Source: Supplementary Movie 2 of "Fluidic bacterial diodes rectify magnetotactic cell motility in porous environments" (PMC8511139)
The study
The authors direct swimming bacteria (Magnetococcus marinus MC-1, which carry internal magnets) against a controlled flow in microfluidic channels, track single cells, and compare their motion with simulations.

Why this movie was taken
It is one of three movies at different flow speeds in a channel whose walls alternate between wide pores and narrow throats (throat width 70 µm; the text gives a pore-to-throat width ratio of 5 for this set, not labelled in the frames). Here the maximum flow speed, reached in the throats, is about 260 µm/s; the other two are 30 and 350 µm/s. Cells swim at about 135 µm/s. A uniform 1.75 mT magnetic field directs them upstream. Cells are unlabelled, imaged by phase contrast (10×) at 30 frames/s or more; in this file they are bright spots on a dark background, with faint channel walls. Flow and field directions are not marked. Playback speed and the length of the white scale bar are not stated.

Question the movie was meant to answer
How do cells directed against this flow move through the pores and throats, and where are they found?

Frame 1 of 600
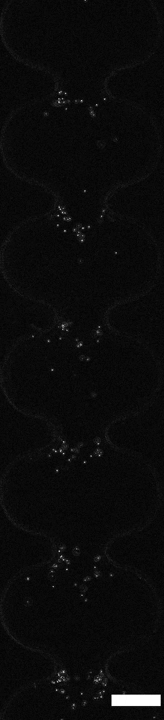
Magnetococcus marinus MC-1 is a small spherical bacterium driven by two flagellar bundles. Its chain of magnetite magnetosomes acts as a compass needle: the field turns the cell passively, while the flagella supply the thrust. Here the field points the cells upstream, and shear in the flow tends to rotate them off that heading. At about 135 µm/s, a cell cannot advance against the 260 µm/s reached in the throats. These pores look about 3.3 throat widths across, so their flow would fall to roughly 80 µm/s, which a cell should outswim, if the stream spread over the whole width; in so short a pore the midchannel jet may stay faster. The experiment asks whether cells still pass a throat, perhaps through slower fluid near its walls, and where they collect if they do not.

The population is already unevenly distributed. Cells crowd the same side of every throat, at its mouth and just inside the adjoining pore, while most of each pore is nearly empty. Several groups sit near the two throat corners, joined by a looser arc that bulges into the pore at midchannel, as expected if cells stall where the central jet slows to their swimming speed. This side is therefore probably downstream. Ringed, defocused cells show that they occupy several depths. One frame cannot distinguish swimmers held in balance from cells in transit or stuck to walls.

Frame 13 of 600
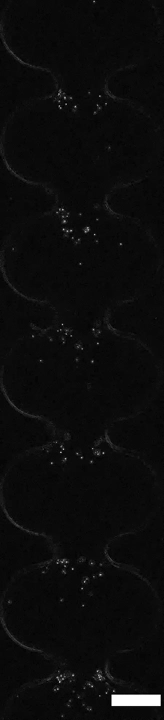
The bacteria hold station as a group while individual cells keep moving, so the crowds are made of live swimmers in turnover, not cells stuck to the walls. At the second throat, a midchannel cell is carried steadily out of the constriction toward the pore, the motion expected of an upstream-pointing swimmer in a jet faster than itself. This supports the earlier reading that the crowded side is downstream.

Beside that throat, cells near one corner slip inward and downstream to join the arc. Another slides sideways from the arc's tip toward the pore's flank, and a lone cell farther out, after a brief backward dip, advances toward the throat side. Together these paths suggest recirculation: cells lose ground in the fast core, then regain it in slower flanking fluid. The opposite corner group keeps its place, but its members move in a circular sense: those beside the wall climb, those at its upstream tip edge inward, and those on the jet side slip downstream. That corner is therefore probably a small orbit rather than a point of rest, although no cell closes a circuit here. I see no cell pass upstream through this throat.

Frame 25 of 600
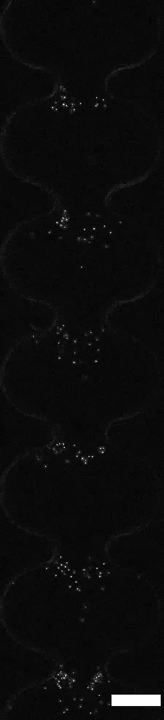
The recirculation inferred earlier is now better resolved at the second throat, where different cells trace each leg of it. At the group's upstream tip, a cell slides off the corner toward the jet. A midchannel cell is carried downstream but loses about half its speed, as expected when the jet widens and its drag falls toward the cell's thrust. At the arc's far edge, cells veer outward on both sides, then turn upstream. The lone cell on one flank climbs steadily to the throat side and begins bending inward, while cells beside the corner rejoin its cluster.

A tight midchannel knot also spreads apart, so its members were passing neighbours, not a bound clump. The two sides turn as mirror images. Shear should tilt an upstream-pointing cell inward, because faster core fluid drags its inner side downstream; this fits the inward turn at the corner. The outward veer farther down is more likely driven by the spreading flow. A lone cell near midchannel at the pore's widest part loses ground only slowly, so the core flow there probably still slightly exceeds its swimming speed. No cell at this throat visibly completes a loop or passes upstream.

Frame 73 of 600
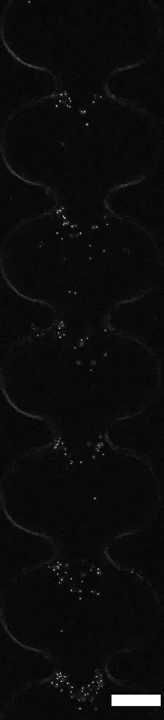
The bacteria in the corner groups are now seen to orbit. Beside the first throat, one cell turns inward at the upstream tip, drops along the jet's edge, swings back to the wall and climbs to where it began, closing its circuit by about frame 58. Cells close similar loops beside the other throats, and the two corners turn in opposite senses: upstream by the wall, downstream by the jet. The crowd is therefore held largely by two small counter-rotating orbits. Below the fifth throat a wider loop surrounds them: one bacterium starts near midchannel deep in the pore, crosses sideways with almost no net downstream motion, then climbs along the flank to the wall beside the throat. In the first pore, another cell stalls, drifts sideways and turns upstream on the opposite flank.

Retention is not complete. A faint, defocused cell runs from the first pore through the second throat to its crowd, two to three times faster than cells usually slip down that core. It was probably not thrusting upstream at the time, but its heading is not visible. In the second pore, a cell swept down midchannel joins the lone one there, and the pair slips slowly toward the next throat. I see no upstream passage through a throat.

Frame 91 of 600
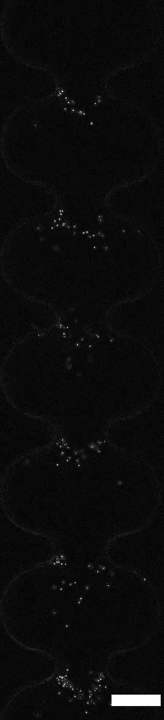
The bacteria renew each crowd by recirculating on both flanks, now seen within one pore. Below the fifth throat, a cell leaves the arc downstream, loses speed as it veers outward, stalls and turns upstream. Across the jet, another slides outward, then climbs and begins to bend inward. Slowing before turning fits a cell leaving the fast core for fluid it can outswim, while the field restores its heading. A lone cell below the fourth throat makes the same turn much deeper in its pore, so loop size varies, probably with depth and entry path.

Downstream leakage is now visible. The midchannel pair reaches the third throat, gaining speed as the channel narrows and blurring out of focus. The leading cell passes the narrowest part and comes down toward the crowd on the far side, while its partner lags at the throat's mouth. A cell that fails to leave the core can thus be handed to the next crowd downstream.

Corner groups are also dynamic: the first throat's main group strings out along the arc, the fifth's compacts, and cells refill the fourth's gap. I see no upstream passage.

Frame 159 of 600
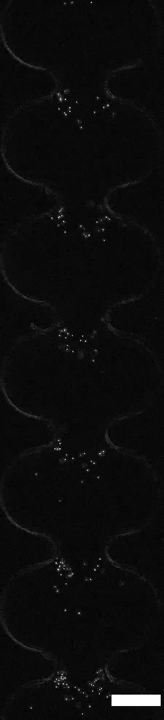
The bacteria can recover lost ground from deep in a pore, so leakage from the core is not inevitable. Near midchannel in the fifth pore, close to its widest part, one cell stalls and then climbs slowly upstream. The flow there has probably fallen just below its swimming speed.

Others are lost. At the third throat, the lagging member of the leaking pair appears to hover just upstream of the narrowest part for about 45 frames, faint and defocused, then is swept through to the crowd below. It probably held on in slower fluid near the floor or ceiling until it drifted into the core. Deep in the fifth pore, another defocused cell moves down to the mouth of the last throat. Leakage therefore links neighbouring crowds, but only downstream.

Nearer the fifth throat, a close pair moves sideways from midchannel to the flank, then climbs toward the corner group. In the second pore, a mostly defocused cell loops much wider: out to the side wall, upstream, then inward. These returns help refill the crowds: the fifth corner group becomes denser, a chain briefly bridges its throat mouth, and the first throat's sparser corner gains cells. I see no upstream passage.

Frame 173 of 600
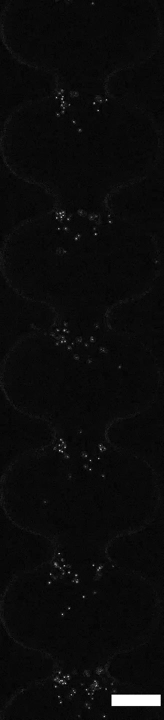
The bacteria below the fifth throat now show how the recirculation brakes and reverses. Two cells peel off the inner edge of the larger corner group and are carried downstream. The leading one slows steadily almost to a standstill near midchannel, as expected where the widening jet's speed falls to the cell's own. The other crosses to the opposite flank and defocuses, so a cell can change sides and perhaps depth.

Deeper in this pore, one cell sweeps outward from midchannel while another creeps upstream, nearly balanced. On the flank, two more climb toward the corner, quickening as they go. Cells below the third and fourth throats veer to opposite flanks, and the fourth's turns slowly upstream.

The defocused cell that had drifted to the mouth of the last throat slides on through it and fades into the crowd below, apparently another downstream passage. Inside the fourth throat, a faint cell reaches beyond the corner group to about the narrowest part, then slides toward midchannel and slips back. Strong core flow probably ends such attempts. I see no complete upstream passage.

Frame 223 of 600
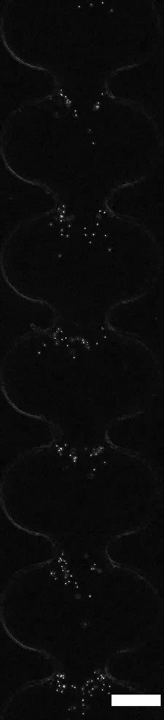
The bacteria that slip out of the crowds are recovered by different routes, depending on where each one stalls. Below the fifth throat, one cell is carried past its neighbours along midchannel, slows to a stop deep in the pore, then creeps back upstream: drag in the widening jet has probably fallen below its thrust. Another climbs one flank and bends inward to rejoin the larger corner group, while a defocused cell climbs the opposite flank.

In the first pore, two neighbours part. One moves to the flank and turns upstream; the other hovers near midchannel, closer to its throat, so stalling depth varies, perhaps with swimming speed or height in the channel.

The fifth throat's larger group stretches into a diagonal chain toward the jet, and the arcs at other throats close and reopen. The same side usually holds more cells, though not at the last throat; slight field misalignment or a swimming bias could explain this. I see no complete throat passage.

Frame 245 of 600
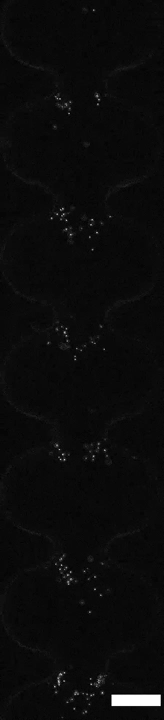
The bacteria close the upstream end of the circulation at the second throat: at one corner, cells file through the inward turn and slip back downstream. Two cells already at the corner do this first. Two more climb the flank, bend inward beside the wall and drop along the jet's edge, and another is just starting the turn behind them. Their upstream heading probably persists while shear and inward drift carry them into fluid faster than they swim. Such a corner is therefore an orbit with replacement: cells arriving from the wide flank loop feed it as others leave along the jet.

On the opposite flank, a lone cell drifts downstream and inward, stalls, then climbs back toward the crowd, so recovery need not begin with an outward veer. Two cells hover at different depths in the fifth pore. Deep in the third pore, a faint, defocused cell slides from one flank toward the fourth throat, a possible new leak.

The fourth throat's arc opens and its usually smaller corner group now looks larger, so the side bias is not fixed. I see no upstream passage.

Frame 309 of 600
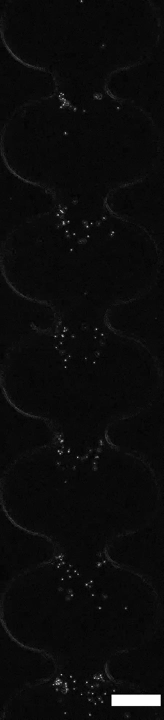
The bacteria continue to circulate, and below the second throat one cell draws the whole recovery curve. It stalls well downstream of its neighbours, drifts outward with little net loss, then climbs along the flank, faster with each step. Below the fifth throat another cell is swept deep into the pore, stops and creeps back.

The faint cell that had approached the fourth throat from the third pore is lost downstream: it drifts across the throat's mouth, nearly stalls by the opposite wall at the narrowest part, then sharpens and slips through into the crowd below. At the second throat a cell tries the reverse: it climbs from the corner just past the narrowest part, bends inward and starts to slip back.

In the first pore, a cell that often defocuses seems to loop the opposite way from most: from the side wall it moves downstream and inward almost to the next throat, then climbs near midchannel. It perhaps began at a different depth or with a misaligned heading.

The second and fourth arcs close into continuous bridges, then loosen, as expected from uneven traffic around stable loops. I see no complete upstream passage.

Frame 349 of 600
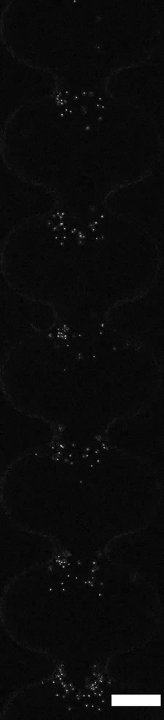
The bacteria now leak downstream at several throats. In the second pore, a defocused cell leaves the side wall, cuts diagonally to midchannel and shoots through the third throat, overtaking a slow cell that had hovered at its mouth and slips through beside it. The fast one outruns the usual core traffic even before the channel narrows, so it was probably swimming with the flow rather than against it, through reversal or misalignment. At the first throat, a cell from the pore above comes through at the ordinary pace and joins the crowd, while another follows toward the throat's mouth. In the third pore, a cell drops fast along midchannel to the narrowest part of the fourth throat, slides to its wall and halts there, defocused.

Most cells still recirculate. At the second throat, they file off one corner, are carried inward and downstream, and slow until several line up across the jet in a short, curved row, which then breaks into loose groups. The row probably marks where drag in the widening jet matches their thrust. In the first pore, a defocused cell again travels from the side wall downstream and inward.

The last throat's crowd grows into two dense lobes joined by an arc, while the third's arc thins. I see no upstream passage.

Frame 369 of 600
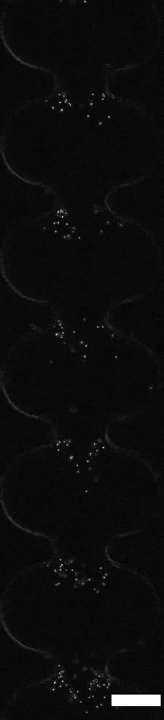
A bacterium that has just been swept down to a throat can partly undo the loss through slow fluid near its surfaces. At the fourth throat, the defocused cell that had dropped in from the third pore and halted beside the wall at the narrowest part now climbs back upstream, nearly 30 µm to the edge of that pore, then slows and bends inward. Its defocus suggests it is near the floor or ceiling, where drag is probably below its thrust. At the first throat, a defocused cell from the pore above drifts down to the throat's mouth beside the wall, stops short of the narrowest part and likewise begins to turn upstream. Neither cell came from the crowd downstream.

Most cells still recirculate. Below the second throat, the arc drains to both flanks: one cell veers outward and then climbs, another climbs beside the wall and bends inward, and the midchannel knot drifts to the other flank, whose corner group compacts. Below the fourth throat, the row sharpens into a V as cells from both corners converge on the jet; a cell beyond its tip barely loses ground.

In the third pore, one cell traces the usual recovery curve, while another reaches the side wall and runs downstream along it. The opposite-handed path is therefore not confined to the first pore, but its cause remains unclear.

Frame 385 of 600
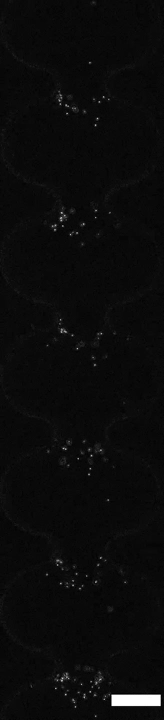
The bacteria show how the core ends a stand made at a throat's edge. The defocused cell at the upstream edge of the fourth throat keeps bending inward, comes into focus near midchannel, and is then swept through the constriction to the crowd below, gaining speed as it goes. It had probably left slow fluid near a floor or ceiling for the core, which outruns it. Because it came from the third pore, this completes a delayed downstream passage. Just upstream of the first throat, the cell that had come down from the pore above follows a similar curve: it creeps upstream, drifts inward and starts to slip back.

Below the fifth throat, two pairs of neighbours separate. On one flank, one cell is carried deeper, slows and defocuses, while its partner veers outward and climbs. On the other, the inner cell hovers while the outer climbs, quickening. Small differences in position, depth or swimming speed probably decide which route a cell takes.

The fourth throat's V loosens, and the cell beyond its tip drifts sideways, losing little ground.

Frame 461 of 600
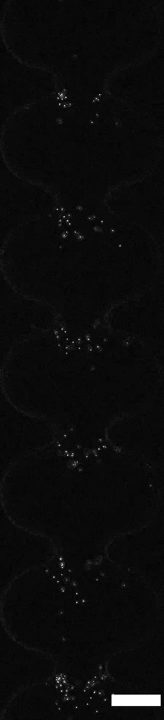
The bacteria keep recovering lost ground at very different distances from their throats. Below the second throat, one cell drifts downstream near midchannel, slows, veers outward, then climbs the flank faster with each step, as expected when it leaves the jet for fluid it outswims. Below the fourth throat, two cells turn upstream on the same flank in succession. The later one swings almost to the side wall, so loop width is not fixed by the throat alone. The third-pore cell that had run down the side wall comes inward, dips to the narrowest part of the fourth throat, then turns and climbs near midchannel toward its own crowd. Even reaching a throat need not mean being lost through it.

At the throats, traffic goes both ways but only the downstream trips are completed. The first throat's hoverer drifts into the core and shoots down to the crowd. Later a faint cell leaves that crowd's corner and climbs about 45 µm beyond the narrowest part, still there at the end. At the third throat, a cell climbs along one wall past the narrowest part, bends inward and is swept back. Both climbers are defocused, probably near the floor or ceiling.

The first arc drains, while the third closes into a bridge. I see no complete upstream passage into a neighbouring crowd.

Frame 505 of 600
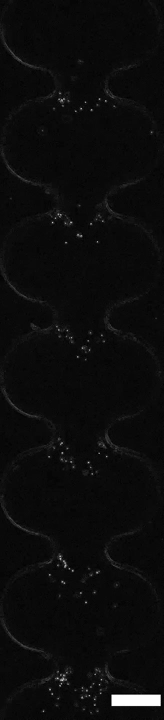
The bacteria feed an outer branch of the circulation along the pore's side walls. In the first pore, a defocused cell appears to climb one flank, bend outward and then run downstream along the wall. On the opposite flank, another goes down the wall, turns inward and starts back upstream. A third pore cell makes a similar wall run. Wall-side fluid should be slower than swimming speed, so these cells are probably not pointing upstream there; contact with the wall or a brief swimming reversal could explain it, but heading is not visible.

Below the fifth throat, one cell drifts outward with little loss, then climbs faster, while another follows deeper. A defocused cell climbs from near the next throat, close to midchannel, back to its own crowd's tail. The corner group compacts, then files toward the jet.

Just upstream of the first throat, a defocused cell hovers, slipping slightly downstream, perhaps near balance by the floor or ceiling. I see no complete upstream passage.

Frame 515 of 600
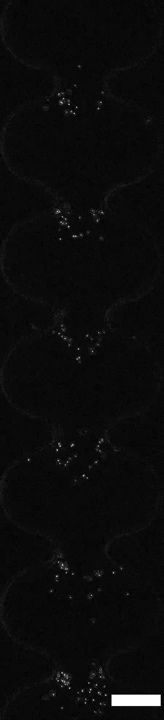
The bacteria below the fifth throat recover along both flanks at once. On one flank, a cell climbs toward the throat wall while another sweeps outward, coming into focus as it rises. On the other, a close pair climbs and swings from side by side to in line, as loosely associated neighbours would. Near midchannel, one cell slips slowly downstream as a deeper one creeps up to meet it; small differences in swimming speed or depth probably set opposite net motion in nearly balanced fluid. The cell near the next throat keeps climbing.

In the first pore, a defocused cell climbs one flank and bends inward toward the crowd, while another climbs slowly along the opposite side wall, so wall-side travel is not only downstream. Just upstream of the first throat, the hovering cell sharpens and slips back toward the constriction, suggesting its hold there was temporary.

The first arc opens as its cells gather toward one corner. I see no complete upstream passage.

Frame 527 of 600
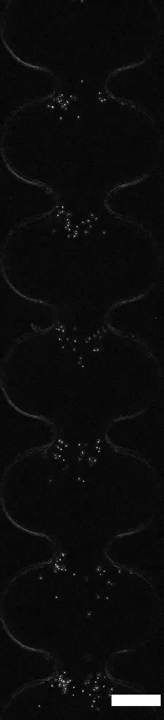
The bacteria that reach into or beyond the throats are being returned by the core flow, now at three throats at once. Inside the fourth, a defocused cell first hovers near midchannel, then is swept back toward its crowd, gaining speed and sharpening as it goes. At the third, another leaves the corner, slides inward and falls back. The earlier hoverer above the first throat slips steadily to its upstream mouth. These returns support a depth route: slow fluid near the floor or ceiling probably permits the advance, and drifting into faster fluid ends it.

Below the fourth throat, the stages of recovery appear together: a deep pair slows almost to a standstill while a fainter neighbour drifts outward at nearly constant distance from the throat, then begins to climb. Near the corner, one cell veers outward and climbs to the wall as another comes inward.

The second throat's larger corner group drains into a midchannel knot. I see no complete upstream passage.

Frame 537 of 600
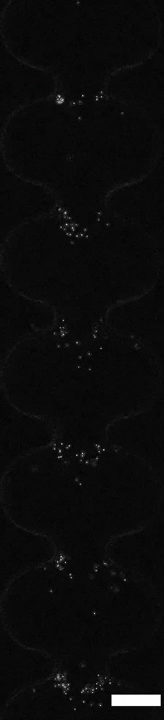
The bacteria complete one return and show one striking exception to the usual braking. At the first throat, the former hoverer slides steadily through the constriction to the crowd, confirming that it could not hold its position upstream. Below that throat, another cell is carried deep into the pore at nearly constant speed while defocusing into a ring. An upstream-pointing swimmer should slow as the jet widens, so this cell may be misaligned, briefly reversed or changing depth; its heading is not visible. It is a better candidate for downstream leakage than its stalling neighbours.

Most other cells follow the established loop. Below the fourth throat, a defocused cell veers outward and climbs, while a deeper midchannel pair barely loses ground. Below the fifth, a pair climbs outward and defocuses as a deeper cell drifts only sideways, near balance.

The first throat's larger corner group compacts into a tight clump, and the second's midchannel knot shifts toward one corner, opening the bridge. I see no complete upstream passage.

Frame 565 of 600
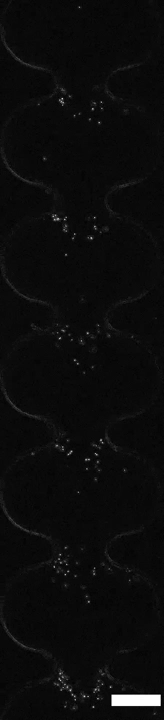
The bacterium flagged earlier as the best leakage candidate in the first pore is recovered instead, which corrects that reading. Still defocused, it slows just upstream of the second throat, slides to the flank and climbs, sharpening as it goes. It probably left the faster core for fluid it can outswim, perhaps also changing depth. Even reaching this close to the next throat need not mean being lost to it.

The second throat's crowd divides: part draws back to its original corner while a short file crosses midchannel toward the opposite flank, so the jet's edge feeds both return limbs. Just downstream, one cell drifts outward, then deeper and inward, another recovery not yet completed. Below the fourth throat, a cell veers outward and climbs, quickening.

Below the fifth, a cell creeps upstream as others slip down to meet it, nearly balanced from opposite directions. The first throat's tight clump unravels into a bridging arc, then loosens, so it was not an attached aggregate. I see no complete upstream passage.

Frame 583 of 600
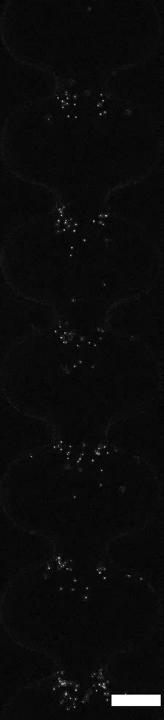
The bacteria at the second throat's jet edge are now sorted into both return limbs. Two neighbours from the short file part: one defocuses, moves to the nearer flank and climbs, while the other is carried diagonally across the jet past the pore's widest part, slowing only near the end. The midchannel knot also splits, with one cell turning upstream along the far flank, another crossing inward and a third hovering. Small differences in depth, position or heading probably set these routes.

A lone cell just downstream barely shifts, so its thrust must nearly cancel drag. Similar hoverers persist below the fourth and fifth throats, and even just upstream of the third.

In the first pore, the recovered cell keeps climbing, quickening toward its crowd, which strengthens the correction that it was not leaking. The first and last arcs drain into separate corner groups, while the fourth's closes. Faint, defocused cells linger inside the first throat, perhaps in slow fluid near the floor or ceiling, but I see no complete upstream passage.

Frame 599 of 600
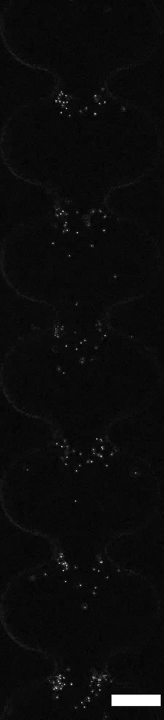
The bacteria keep leaving and rejoining the crowds to the end, and below the fifth throat both halves of the loop run at once. One cell slips off the smaller corner group and is carried diagonally to midchannel, slowing only late as it defocuses into a ring. On the opposite flank another drifts outward, then climbs faster with each step. Between them, two cells barely change distance from the throat, and others leaving the larger corner group brake to near-balance.

Two more climb that smaller group's flank in file, turn inward before reaching the corner and slip slightly downstream. Fluid there should be slow, so drag alone is a weak explanation; tilt by shear or wall contact probably contributes.

In the second pore, the lone cell near midchannel still barely shifts, so its thrust and drag stay matched, while its neighbour veers to the flank and climbs. The cell swept diagonally past the pore's widest part has turned and is climbing too, so it is being recovered. Single cells hover above the third throat and deep in the fourth pore. The fourth arc forms a V, then loosens into a bridge. Across the frames examined, cells collect by continual turnover on the throats' downstream sides, with no complete upstream passage seen.

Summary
*M. marinus* MC-1 cells are turned upstream by their magnetosomes and pushed by their flagella. In the throats the flow outruns them; beside the jet in the pores they outswim it, while on the pore midline thrust and drag are often nearly matched. The resulting circulation maintains a crowd on the downstream side of each throat. The crowds are present at frame 1 and persist to frame 599; 600 frames last at most about 20 s if none were dropped.

Early frames (1–25) show cells carried out along midchannel, slowing, veering outward and turning upstream. By frame 73 single cells close whole circuits: each corner group is a tight orbit, upstream by the wall and downstream by the jet, with opposite senses at the two corners. Among tracked cells that circle repeatedly, one turn takes typically about 40 frames. A wider flank loop surrounds these orbits, and arcs between the corners close, form V shapes or drain (349–385, 461, 599). Cells deep in pores often recover (159, 223, 565). Others leak downstream through a throat: I count about ten, near frames 54, 85, 142, 160, 262, 328–331 (two), 345, 380 and 394. The widening flow probably drives the outward veer, and shear the inward turn.

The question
Cells directed against this flow do not cross the throats upstream. They recirculate just downstream: out with the jet, sideways as it weakens, upstream along the flanks and back toward the jet, many of them in small corner orbits. They are found mainly at the two throat corners and along the arc between them, while most of each pore stays sparse.

The movie answers clearly where cells collect (1, 159, 349, 515, 599) and how they circulate (25, 73, 245, 309). In all 600 frames I found no complete upstream passage, only partial advances that returned or were unfinished at the end, although faint, defocused cells could hide rare ones. A few cells do pass downstream, so neighbouring crowds exchange cells one way. The companion movies confirm the flow direction and the effect of speed: at 30 µm/s tracked cells stream upstream through every throat, and at 350 µm/s core cells are carried downstream through every throat while corner groups persist. This movie is the intermediate, trapping case.

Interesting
First, defocused cells climb from a crowd past the narrowest part of a throat, up to about 45 µm beyond it, then return when they drift toward midchannel (419–535 at the first throat, 402–441 at the third). One at the third throat is still upstream at the end (541–599). A cell swept down to the fourth throat also climbed back to its upstream edge before being lost (343–385). Slow fluid near the floor or ceiling may offer a partial route upstream. The returns are clear; I am moderately confident about depth. Three-dimensional tracking, or channels of different height, would test it.

Second, leaks come in two kinds. Slow ones slip through at the usual core pace, sometimes after hovering at the throat mouth (142, 262, 345). Fast ones travel two to four times as quickly (54, 328), and the latter outran the usual traffic while still in the pore, so it was probably swimming with the flow. Related cells run downstream along side walls, then move inward (309, 349, 369, 505). Wall contact, misalignment or brief reversal could cause this; confidence is low to moderate. Imaging heading at higher magnification and varying field strength would separate these causes.

Third, the same corner usually holds more cells: in at least 95% of frames at the first, second, third and fifth throats, but only 70% at the fourth and 60% at the last. In the 350 µm/s movie the imbalance is smaller and reverses at one throat. It could reflect field misalignment, channel asymmetry or a swimming bias. I am confident of the bias here but not its cause. Tilting the field slightly, rotating the device and counting cells over longer recordings would test it.

